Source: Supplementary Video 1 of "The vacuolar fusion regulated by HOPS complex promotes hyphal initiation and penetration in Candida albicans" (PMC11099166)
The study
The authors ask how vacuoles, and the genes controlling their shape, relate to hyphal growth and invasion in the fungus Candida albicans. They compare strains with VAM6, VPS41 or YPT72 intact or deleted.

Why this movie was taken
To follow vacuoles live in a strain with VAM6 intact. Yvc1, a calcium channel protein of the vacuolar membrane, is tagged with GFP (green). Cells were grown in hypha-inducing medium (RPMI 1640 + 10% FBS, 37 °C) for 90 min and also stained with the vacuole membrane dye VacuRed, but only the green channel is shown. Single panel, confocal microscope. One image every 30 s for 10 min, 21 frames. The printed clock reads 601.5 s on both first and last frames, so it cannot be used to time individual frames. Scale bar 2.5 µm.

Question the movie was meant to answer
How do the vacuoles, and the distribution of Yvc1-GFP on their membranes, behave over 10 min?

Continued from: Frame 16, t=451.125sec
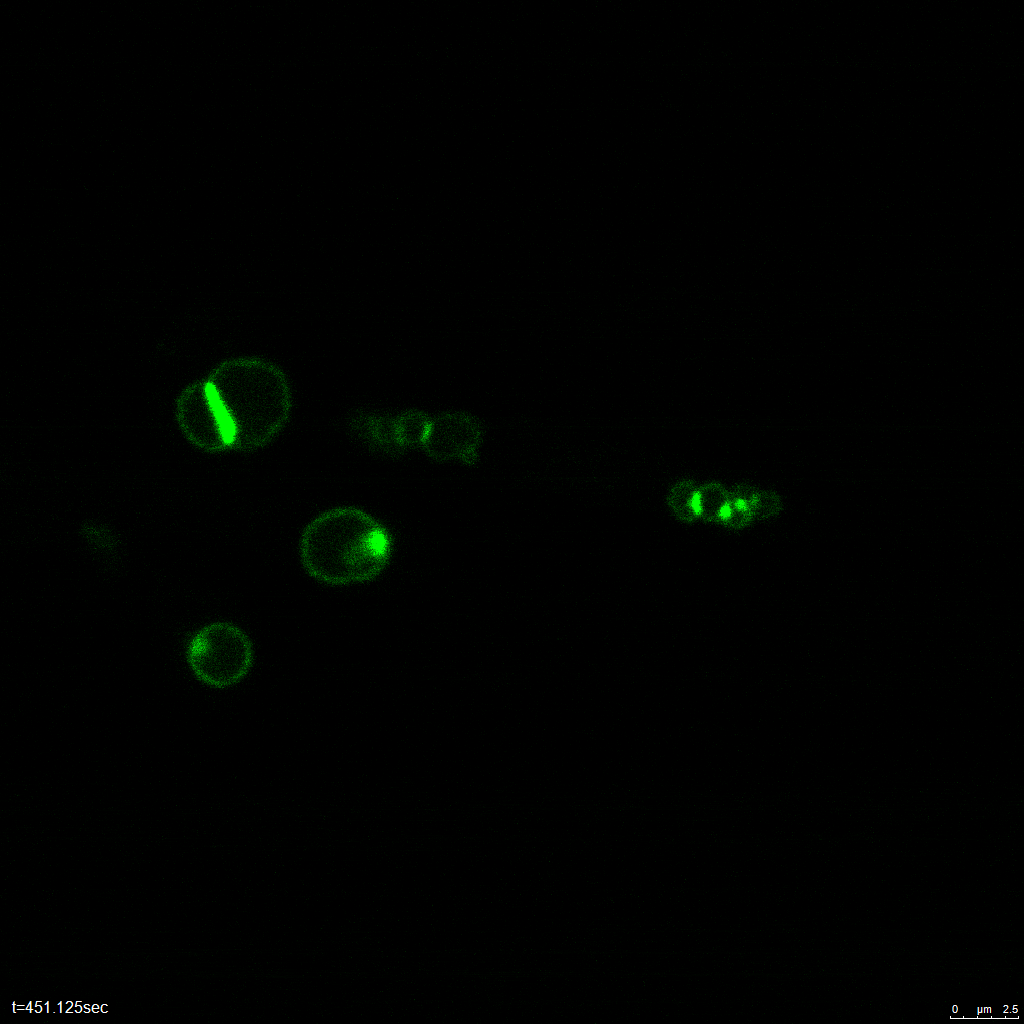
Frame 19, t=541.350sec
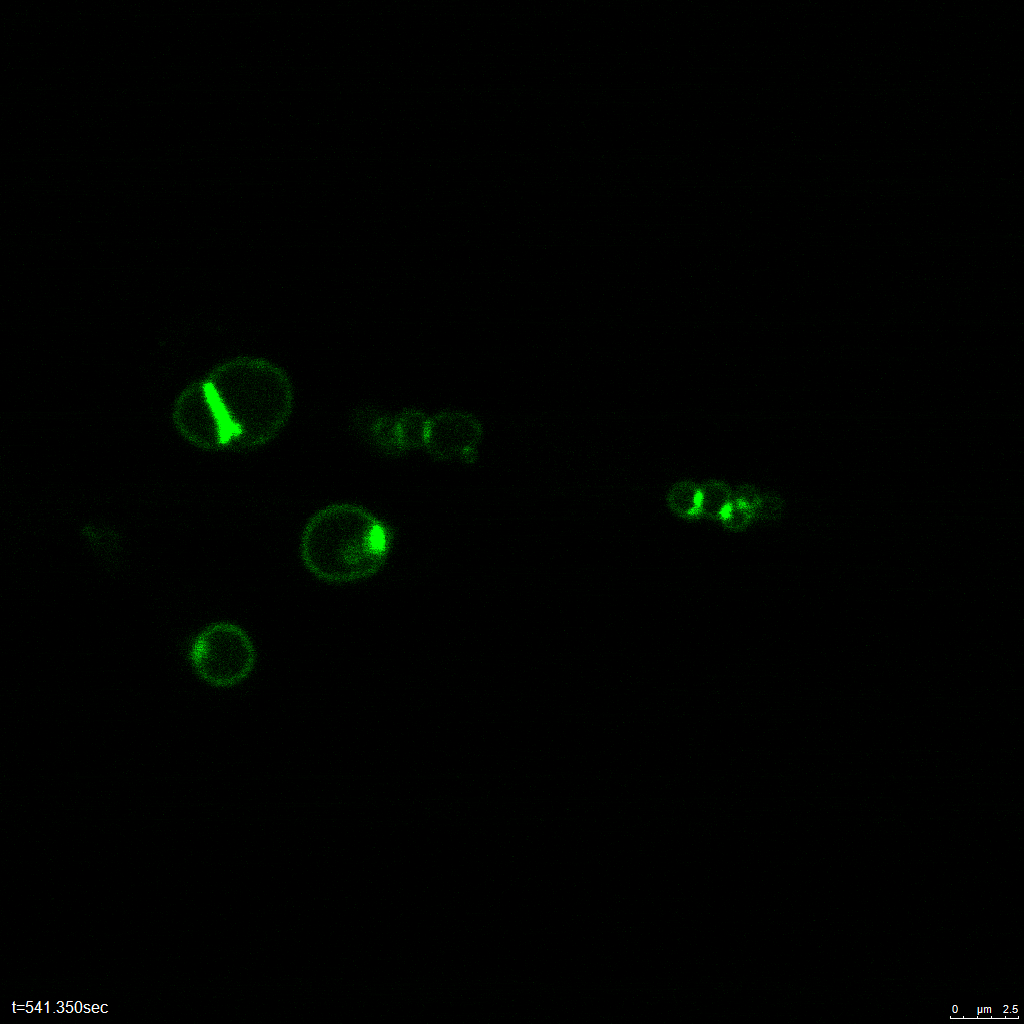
The upper pair's contact is remodelling further at one end while the vacuoles stay docked. After the brief bulge at 421 s, a short Yvc1-rich spur emerges at the same end by 481 s, becomes a distinct fork by 511 s and persists at 541 s, pointing into the larger lumen while the rest of the bar stays straight. Boundary membrane is probably folding there, although a small vacuole wedged at the junction or a locally tilted contact could look similar. The intact bar gives no sign of fusion.

The lower pair's second lumen has not returned, so renewed tilting remains unconfirmed. Its Yvc1 focus has held for about two and a half minutes and lengthens slightly along the edge; a fainter patch beside it at 511 s softens back to haze, and a faint rim of signal shows beyond the focus in the same frame. That persistence favours a dense Yvc1 domain at the edge, and late fusion stays possible.

At the hyphal base, the corner body stays compact and round, consistent with a small vacuole. The tip cluster's bar bends and the vacuole nearest the apex dims, probably leaving the section, but the other junctions persist.

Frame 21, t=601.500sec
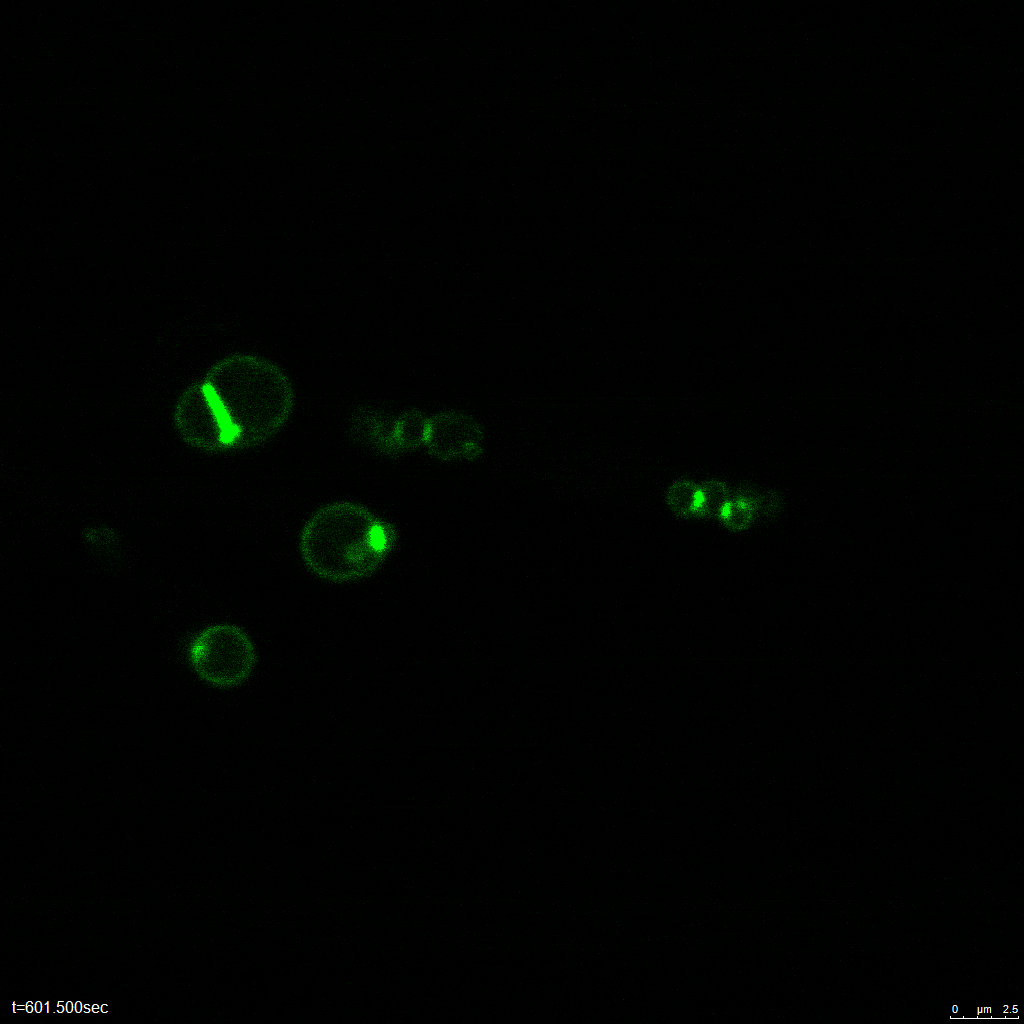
The lower pair may still contain two vacuoles. A faint membrane bulges beyond the compact Yvc1 focus more clearly at 601 s than the slight rim seen at 511 s, as if a small cap of the second vacuole is re-entering the section. This weakens the late-fusion reading, although no clear second lumen has returned and a bleb could look similar. Yvc1 has stayed in this dense patch for about three and a half minutes while haze shifts beside it.

The upper pair's spur draws back into a rounded knob at the end of the bar, so the fold or wedged vacuole I proposed is reversible or has turned; the bar itself remains intact. At the hyphal base, the corner body again resembles a tiny ring, favouring a small vacuole over a membrane fold. The tip cluster's bent bar breaks up and compacts into a focus.

Across the movie, Yvc1-rich contacts move and reshape for ten minutes. The pair in the mother cell neither fuses nor separates; the outcome of the other large pair cannot be read from this section.

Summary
Candida albicans vacuoles store calcium, and Yvc1 can release it across the vacuolar membrane. In yeasts generally, Rab7 and HOPS tether vacuoles before SNAREs fuse them, while fission divides them. Here, with VAM6 intact, vacuoles stay in pairs and small clusters, with Yvc1 concentrated where they touch. A brightfield companion movie of this field places one large pair in a mother cell, a row of vacuoles at the base of its hypha and a small-vacuole cluster behind its tip; the other large pair lies in the rounded end of another cell.

The mother cell's pair keeps a Yvc1-rich boundary throughout. A bulge swells at one end at 421 s, a spur appears there by 481 s, forks at 511 s and rounds into a knob by 601 s. In the other pair, the boundary is a bar at first, two edge foci at 90 s, a bar again at 150 s, a focus at 180 s, an oblique bar from 270 to 360 s, then a compact edge patch from 391 s to the end. Its second lumen is clear until 150 s, reduced at 180 s and lost in haze from 210 s. The tip cluster shortens from 4.9 to 3.6 µm in the first minute as its stretched vacuoles round up, then rearranges while keeping Yvc1-rich junctions. The opening frame is mis-stamped 601.5 s; the companion movie dates it to 0 s.

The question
The movie answers this partly. Vacuoles stay mostly docked while rolling and reshaping, and Yvc1 remains unevenly distributed: weak on free membrane, strong at contacts. The 90, 270 and 451 s frames show the contact changing form in the mobile pair, and the same frames plus 601 s show the steady pair's lasting boundary. No fusion or separation is demonstrated. The mobile pair is the one candidate for fusion: its smaller lumen disappears and the larger rounds up, but a bar outlasts the lumen by about two and a half minutes and a faint cap appears at 601 s.

A single optical section cannot separate Yvc1 moving within a contact, the contact tilting, and late fusion. Focus also shifts between frames, most strongly at 90 s, and explains much of the flicker at the hyphal base and in the lone vacuole. The paper's vam6 deletion movie with the same labels shows fragmented clumps instead of large paired vacuoles, which fits HOPS building large vacuoles, but it cannot assign these contact movements to Vam6. Without a calcium reporter, Yvc1 activity is unknown.

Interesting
1. Yvc1 signal at the large contacts is at least four times that on the free membrane, where two membranes predict about twice. The contacts saturate, so the true ratio is unknown. Yvc1 may be trapped or recruited there; folded membrane, or GFP molecules sticking across the gap, could also explain it. In budding yeast, calcium release during fusion is independent of Yvc1, whereas Yvc1 release under osmotic shock leads to vacuole fission (PMC9706634), so the enrichment need not serve fusion. I am fairly sure of the bright contacts and unsure of the cause. Unsaturated Yvc1-to-VacuRed ratios, a monomeric GFP tag and electron microscopy would test this.

2. Docking in the mother cell lasts ten minutes without fusion, although VAM6 is intact. Fusion may be held back after tethering, or the pair may be a lobed vacuole dividing slowly. I am confident of the persistence. Lumen-dye bleaching in one lobe would test continuity, and longer imaging would show the outcome.

3. The mobile contact shows two edge foci, then later one dense edge patch. Yvc1 may form domains within the contact, or the patch may be boundary membrane left after fusion; confidence is low because tilt and focus mimic this, especially at 90 s. Fast z-stacks and photobleaching recovery would distinguish them.

